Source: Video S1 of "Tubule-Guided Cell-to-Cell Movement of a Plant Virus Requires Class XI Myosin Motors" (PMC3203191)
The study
The authors ask whether actin and myosin motors play a part in the cell-to-cell spread of Grapevine fanleaf virus in Nicotiana benthamiana leaves, and in the delivery of PDLP1, a plant membrane protein of plasmodesmata (the channels between plant cells) that acts as receptor for the viral movement protein. They use drugs against actin (latrunculin B) or myosin (BDM) and overexpressed myosin tails.

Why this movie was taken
It is the reference recording of PDLP1:GFP under control conditions, cited beside the untreated tracks that are compared with drug-treated leaves. PDLP1:GFP (green) is overexpressed by agroinfiltration and imaged 48 hours later by confocal microscopy (63x water objective). Green spots are what the authors call PDLP1:GFP-labelled bodies. Single panel, one channel; no drug or myosin tail is mentioned for it, and whether it received the mock DMSO infiltration is not stated. 120 frames, printed clock 0.0 to about 131.8 s, so about 1.1 s apart. Scale bar 10 µm.

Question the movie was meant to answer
How do PDLP1:GFP-labelled bodies behave over time in the cell under control conditions: do they change position, and if so how fast and along what paths?

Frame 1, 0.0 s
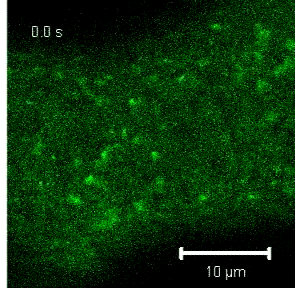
This is probably the thin cortical cytoplasm of a leaf epidermal cell, a layer pressed between the large vacuole and the plasma membrane. PDLP1 is a secretory membrane protein, known to leave the ER on its way to plasmodesmata, where it acts like a receptor for tubule-forming viral movement proteins [PMC2944810]. In plant cells generally, class XI myosins moving on actin bundles drive organelle transport and streaming. In N. benthamiana leaf cells Golgi stacks average about 1.1 µm/s, and it is debated whether they bind myosin directly or enter local streams [PMC4591342]. The experiment asks whether PDLP1 carriers depend on that machinery, and this cell sets the control behaviour.

At time zero, PDLP1:GFP is concentrated in some twenty or more bodies, roughly 0.5–1 µm across, scattered through the cortex rather than lined up along a wall. That size and scatter suit Golgi stacks or post-Golgi carriers, but no second marker identifies them, and some could be plasmodesmal deposits seen face-on. The weak signal between them may be PDLP1 in the ER or plasma membrane, though much of it is detector noise. One body has a faint extension about 2 µm long, perhaps a tubule or a neighbouring carrier. A single frame cannot show movement; bodies in transport should change places, whereas plasmodesmal deposits should stay put.

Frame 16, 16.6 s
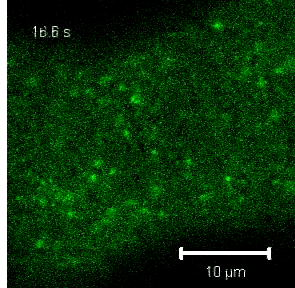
The cell is moving some of its PDLP1:GFP bodies quickly while holding others almost still. At least four bodies, including the isolated one near the upper cell edge, stay within about 0.5 µm of where they began. Others a few micrometres away come and go within seconds. Several gather in a loose cluster by 5.5 s. A bright body just beside it at 8.9 s seems to have run about 4 µm toward the lower cell edge by 11.1 s, near 1.8 µm/s if it is the same body.

Diffusion would probably carry something this large well under 1 µm in that time, and the parked neighbours rule out drift of the whole leaf. Myosin pulling along actin is the likely cause, directly or through local streaming, but this recording does not test it. Parked bodies could be paused carriers or plasmodesmal deposits. The cluster soon disperses, suggesting brief crowding rather than lasting fusion. The extension seen at time zero was gone by 2.2 s, so it was not a lasting structure.

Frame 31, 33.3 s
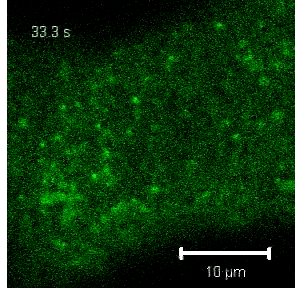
The cell keeps its two behaviours side by side, and now shows a long directed run. A bright body in the lower right half of the cell can be followed in every frame from 17.7 to 23.3 s, covering about 12 µm toward the upper cell edge and speeding up from about 1 to about 2.7 µm/s. At 23.3 s it reaches one of the parked bodies, which looks roughly twice as bright for that frame only. At 24.4 s a bright body lies 5 µm farther along; if it is the same carrier, it passed straight over the parked one and reached about 4.5 µm/s. Steady acceleration along one path fits myosin engaging an actin bundle, though streaming could carry the body equally well.

At least five other bodies, including the one near the upper cell edge, stay within about 0.5 µm for the whole interval, so any pause is long; plasmodesmal deposits remain possible. Signal gathers and rearranges around one parked body on the left, perhaps carriers sharing a track past it. Below it, an irregular patch grows from about 27.7 s to some 5 µm across, probably crowded carriers or PDLP1-containing ER swept in by cytoplasm, though a focus change could contribute.

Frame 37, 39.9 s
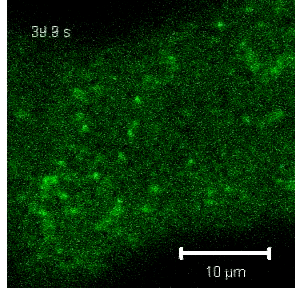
The cell keeps moving some PDLP1:GFP bodies along common routes past others it holds in place. In the right half, a bright body seems to run toward the upper cell edge from 33.3 to 35.5 s, covering about 3.5 µm at roughly 1.7 µm/s. A second appears below it at 34.4 s and heads the same way, at about 3 µm/s in its first step, then slows and nearly stops by 37.7 s, if the matches between frames are right. Slowing and stopping suit a carrier whose motors let go of actin or stall, but local streaming could vary too.

The irregular patch on the left breaks into smaller bodies within about 2 s. Short streaks 2–3 µm long follow at 38.8 s, then a compact cluster at 39.9 s. This favours passing carriers or shifting ER over a stable compartment. Parked bodies nearby stay sharp, so a focus change is now less likely. At least five still hold position, which keeps plasmodesmal deposits possible.

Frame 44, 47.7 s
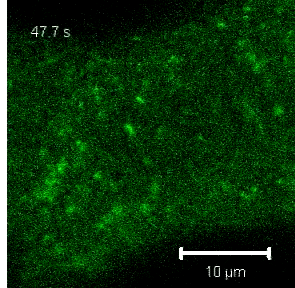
The cell brings a PDLP1:GFP carrier up to a body it has held in place, and the carrier stops there. A bright body about 1.5 µm long appears at 45.4 s, below one of the parked bodies near the middle of the cell and stretched toward it. By 46.6 s a bright body sits on that site, a step of about 2.3 µm (2 µm/s), and at 47.7 s it has barely moved. A second bright body lay on the far side at 45.4 s and could be the one that arrived. The parked site may be a junction on actin or an ER-anchored spot where motors let go. The elongated shape at 47.7 s suggests two bodies side by side, so fusion is not shown.

The left cluster spreads, breaks up and becomes an oblique strip about 5 µm long. Its region stays occupied while its contents rearrange every second, probably carriers or ER moving along a bundle. Nearby parked bodies hold within about 0.5 µm.

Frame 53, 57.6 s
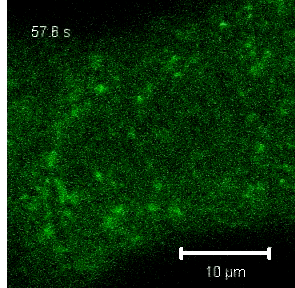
The carrier that arrived at the mid-cell parked site behaves as a visitor and then leaves. It stays bright there, shifting by only about half a micrometre, until 51.0 s. At 52.1 s the site holds only its faint parked body, and a bright body lies about 2.2 µm away toward the lower cell edge, close to where the arriving carrier was first seen. This is probably the visitor departing at about 2 µm/s the way it came. The pause was then roughly 4–7 s, and because the parked body is still in place, two bodies pausing side by side fits better than fusion. A return along the same line suggests a second, opposite actin track or a change of local flow.

On the left, the PDLP1:GFP strip opens into a cluster, then by 54.3 s forms a chain 7–8 µm long pointing toward the upper cell edge. A second later the chain has split into two groups, and by 57.6 s scattered bodies trace a longer, curved path. Carriers or ER are probably passing along one actin bundle, which would explain a lasting route with changing contents, though actin is unlabelled. The parked body beside it holds within about 0.5 µm, so the cytoplasm is not moving as a single sheet.

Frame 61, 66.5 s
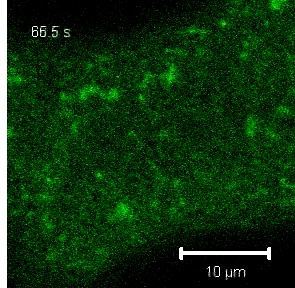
The cell carries PDLP1:GFP bodies along the curved left route toward the upper cell edge, with changes of speed. The best-followed group covers about 2 µm between 57.6 and 58.7 s (near 1.8 µm/s), slows to roughly 0.4 µm/s until 61.0 s, then makes another 2 µm step by 63.2 s. By 66.5 s the lower route is sparser, and bodies form an arc about 6–7 µm long turning across the cell. A bent actin bundle carrying several cargoes would explain this, but streaming or moving ER remains possible, and individual identities are uncertain within the group. In the lower cortex an oblique group condenses into a patch about 2 µm across by 59.9 s and stays there through 66.5 s, probably crowded carriers.

Pauses vary in length and can end. A bright body near the bend holds from 62.1 to 65.4 s, while one near the upper right edge of the view brightens by 58.7 s and remains through 66.5 s. A fainter body below the upper edge, in place for at least 30 s, is gone at 66.5 s, when a larger bright group appears within 2 µm of it. So even a body that stays put for half a minute need not be a plasmodesmal deposit; the longest-parked bodies, still in place, remain the better candidates.

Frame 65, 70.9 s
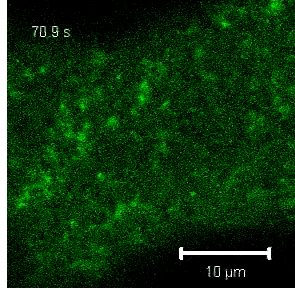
The cell breaks up the arc of PDLP1:GFP bodies and sends one of its larger members back toward the lower cell edge. This body leaves the arc's inner end, appears as a streak 2–3 µm long at 67.6 s and lies about 3 µm lower by 70.9 s, if it is one body throughout. Its average of roughly 0.7 µm/s is slower than the earlier runs and opposed to the group's approach. A carrier following the bend or switching to another actin bundle would explain this, as would a local eddy in streaming.

The lower part of the left route refills meanwhile: bodies gather there from 67.6 s and form a strip about 4 µm long by 70.9 s. The route thus outlasts each batch, as a persistent bundle would allow.

A body near mid-cell holds within about 0.5 µm while signal gathers just above it from 69.8 s. This is perhaps another visitor, coming from the bright group that lay nearer the upper edge at 66.5 s and spread toward mid-cell over the next frames. The isolated parked body on the left and the one near the upper edge also stay, so sheet-like flow remains unlikely.

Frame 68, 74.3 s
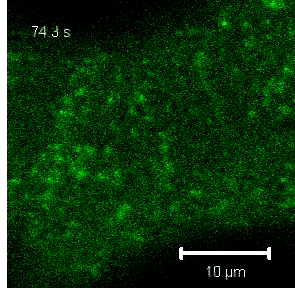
The cell loosens its left-hand PDLP1:GFP traffic into a crowd in which directions are hard to tell. The larger body that had turned back from the arc may speed up: bright bodies at 72.0, 73.2 and 74.3 s lie on nearly one line from it toward the lower cell edge, about 7 µm in 3.4 s (2 µm/s). Meanwhile the lower-left strip breaks up, and one member may move the other way. Neighbouring actin bundles of opposite polarity would allow two-way traffic, as would a shear or eddy in streaming. However, bodies here lie closer together than the distance moved between frames, so other matches fit equally well and opposed movement is not established.

By 74.3 s the left-hand bodies have separated into a small upper group and a broad lower cluster. The parked body beside that cluster has not been carried along, which argues for tethering. The signal above the mid-cell body is gone by 73.2 s while the body itself remains within about 0.6 µm, so this was probably another brief visitor.

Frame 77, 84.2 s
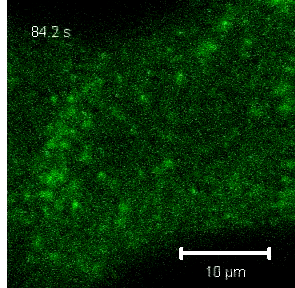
The cell reshapes its traffic on the left around a spot that barely moves. By 77.6 s the broad cluster of PDLP1:GFP bodies has drawn into a strip along the route, and from 79.8 to 82.0 s signal rings a dim centre, the whole about 3–5 µm across. The ring's midpoint shifts by only about 1 µm, toward the upper cell edge, while its bright parts rearrange. Carriers or ER may be skirting an unlabelled obstacle, such as a plastid, or circling in a small eddy; chance crowding is also possible. By 84.2 s the ring is gone and bodies form a chain of at least 9 µm toward the upper cell edge, so the route has refilled again.

The parked body to its right stays within about 0.5 µm during this interval, as does the one near the upper edge. Over more than 80 s both have crept about 1.2 µm in the same direction while their spacing changed by only about 0.1 µm, so the specimen has drifted slowly and neither has moved within the cell. Near mid-cell, a faint body brightens in the single frame at 75.4 s and dims by 76.5 s, then remains close by, probably as a carrier passes. A curved signal about 2 µm long at 77.6 s is too brief to identify as a tubule.

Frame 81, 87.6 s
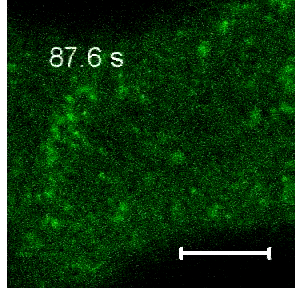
The cell keeps the left route supplied with PDLP1:GFP bodies right up to the bend near the upper cell edge. By 85.4 s they trace a broken, curved line well over 10 µm long; by 86.5 s the brightest signal lies in its middle part, and at the end it hooks across the cell at its upper end. Its members change too fast to match, but a lasting curved path again suits an actin bundle, with a persistent streaming lane as the alternative.

Near mid-cell, a carrier creeps about 1.3 µm toward the upper cell edge by 86.5 s (roughly 0.6 µm/s), then holds within about 0.5 µm. This slow step and stop could reflect brief motor engagement or a tethered body being nudged by flow. Nearby parked bodies, an adjacent pair in the lower cortex and those near the upper edge keep their positions within about 0.5 µm. The last two frames print the same time but are different images, probably the usual 1.1 s apart.

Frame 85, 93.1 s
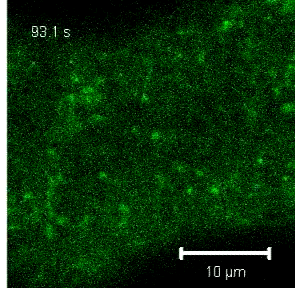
The cell empties the middle of the left route as PDLP1:GFP bodies collect near its upper bend. They form a tight cluster by 90.9 s, whose centre shifts about 2.5 µm onward by 93.1 s (roughly 1.2 µm/s) while the group loosens and dims. Uneven motor speeds on a shared actin bundle could crowd and then disperse them, as could slowing streaming at the bend. By 93.1 s a faint line of signal about 6 µm long marks the lower route, so it is refilling or holds PDLP1-containing ER.

In the lower cortex, a nearly parked body sets off toward the upper cell edge after 89.8 s, covering about 2.7 µm by 93.1 s: first 0.5, then 1.2, then 0.7 µm/s. A neighbour about 2 µm away stays within roughly 0.5 µm, favouring selective motor engagement or release from a tether over local flow. Some parked bodies are therefore paused carriers. The long-parked ones on the left and near the upper edge still hold, now for over 90 s.

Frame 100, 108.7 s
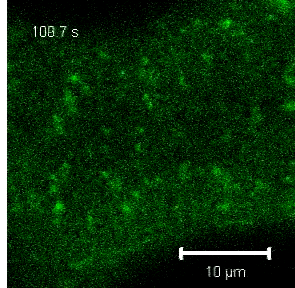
The cell refills the left route, then thins it out. At 95.3 s PDLP1:GFP bodies line up for about 16 µm, from the lower cortex to the bend, so the stretch that emptied earlier filled again within about 2 s. By 102.0 s the chain has broken into short groups, and at the end of the interval (about 109.7 s) a gap of about 4 µm separates upper and lower ones. Bodies changed too much to assign directions, but the recurring path still suits a lasting actin bundle or streaming lane.

Tethering appears to persist beside this traffic. The left isolated body and the one near the upper edge hold within about 0.5 µm here, as does a lower-cortex body, and after more than 100 s their mutual spacing is still within about 0.2 µm of its starting value once slow shared drift is set aside. A faint mid-cell body brightens at 104.2 s and dims by 106.4 s, probably another brief visitor. Farther right in the lower cortex, a nearly parked body seems to creep about 2 µm toward the upper edge after 104.2 s (0.5 µm/s), perhaps by weak motor engagement or flow.

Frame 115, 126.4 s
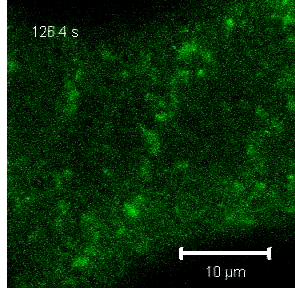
The cell now carries PDLP1:GFP along a second route, through mid-cell, while the left route thins out. Bodies string along the left route at 115.3 s, but from 117.5 s most remaining there are in a short upper group that holds its place within about 1 µm. The mid-cell route fills from its upper end: bodies gather below the upper cell edge at 117.5 s, reach mid-cell by 119.7 s, and by 124.1 s form a broken, slanting chain of at least 15 µm into the lower cortex. Between 120.8 and 125.3 s bright members seem to step toward the lower cortex at about 2.5–3 µm/s, though more than one match is possible. At 126.4 s the route is still occupied but regrouped, with an elongated patch at mid-cell.

A second actin bundle receiving a batch of carriers would explain this, as would redirected streaming or shifting ER; the earlier mid-cell visitors may have used the same path.

The body near the upper edge holds within about 0.5 µm in this interval, as does one between the two routes, though it dims. The diffuse signal of the cell interior has also fallen to roughly half its starting level while the margins have not, so the optical section has probably shifted slightly, into vacuole at the centre. Both bodies suit anchored carriers or plasmodesmal deposits.

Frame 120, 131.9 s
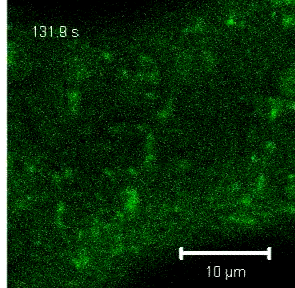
The cell sends a batch of PDLP1:GFP down the mid-cell route, in what looks like the fastest sustained run of the recording. A bright group near the upper cell edge at 126.4 s appears progressively lower in each frame to 129.7 s, covering about 13 µm (roughly 4 µm/s, slowing a little on the way). It then probably slows to 2–2.5 µm/s and ends as a patch about 2–3 µm long in the lower cortex. Its shape changes throughout, even to a crescent, so it is probably several carriers or PDLP1-containing ER moving together, by myosin on a shared bundle or in a local stream.

On the right, bodies line up by 129.7 s along a third slanting path about 10 µm long.

A faint body only 4–5 µm from the fast group holds its place, and the one near the upper edge has kept its position relative to other parked bodies for over 130 s. Under these control conditions, PDLP1:GFP thus combines fast, intermittent travel along recurring paths with long-held positions. This is consistent with actomyosin transport, but the drug and myosin-tail comparisons must test it.

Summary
PDLP1:GFP bodies show two behaviours in what is probably the thin cortical cytoplasm of an epidermal cell. Some travel in runs of about 1–4 µm/s with pauses. A path on the left emptied and refilled repeatedly (47.7–115.3 s) and was lined with bodies for 16 µm at 95.3 s. A mid-cell path then filled from its upper end (117.5–124.1 s) and carried a group about 13 µm toward the lower cortex at roughly 4 µm/s (126.4–129.7 s). In plants generally, class XI myosins on actin drive such movement, directly or through streaming. In N. benthamiana leaf cells Golgi stacks average 1.1 µm/s and a myosin-bound membrane compartment 3.2 µm/s [PMC4591342], so the fastest runs here exceed the Golgi average.

Other bodies stay put relative to one another. Four followed from start to end shift together by about 1.7–2.2 µm, probably specimen drift, while their mutual distances change by no more than about 0.6 µm. This supports tethering, and the drift (under 0.02 µm/s) hardly affects run speeds. The two behaviours are not strictly separate: a body parked for at least 30 s was gone at 66.5 s, and another set off after 89.8 s.

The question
The movie answers it partly. PDLP1:GFP bodies clearly change position, in fast, intermittent runs. The best-followed are one body at 17.7–23.3 s (about 12 µm, from 1 to about 2.7 µm/s) and a group at 126.4–129.7 s (about 4 µm/s); bodies on the mid-cell path at 120.8–125.3 s (2.5–3 µm/s) are less certain. Paths are straight or curved and recur. Different paths run opposite ways, and a visitor at mid-cell came and left along one line (45.4–52.1 s); two-way traffic in the left crowd near 74 s could not be established. Other bodies are essentially stationary once shared drift is discounted. Speeds are estimates, because bodies move micrometres between frames and matches in crowds are uncertain. Actin and myosin are unseen, so the motor is not identified.

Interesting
1. Four parked bodies keep their spacing for about 132 s, yet those in the interior dim while the one near the upper edge stays bright. The diffuse signal of the interior also falls to roughly half while the cell margins keep theirs. Simple bleaching would dim both, so the section has probably moved slightly deeper at the centre. The bodies could be plasmodesmal deposits or carriers held at ER–plasma membrane contacts. I am confident of the shared spacing, not the identity. Callose staining, a Golgi marker, FRAP and z-stacks would test this.

2. A carrier stopped at a parked site for about 4–7 s and then probably left the way it came (45.4–52.1 s), leaving the parked body behind. A running carrier also met a parked body at 23.3 s, and brief brightenings followed near mid-cell. This could be cargo exchange, a pause at an actin junction, or simple overlap. Confidence in the visit is moderate, in its meaning low. Two-colour photoconversion and faster imaging, with labelled actin, would test it.

3. Signal often moves in groups that change shape, once ringing a dim centre (79.8–82.0 s). Shared bundles, streaming or moving ER could explain this. I am confident of the grouping, not the cause. Imaging with ER, Golgi and actin markers, plus inert tracer particles for flow, would separate them.

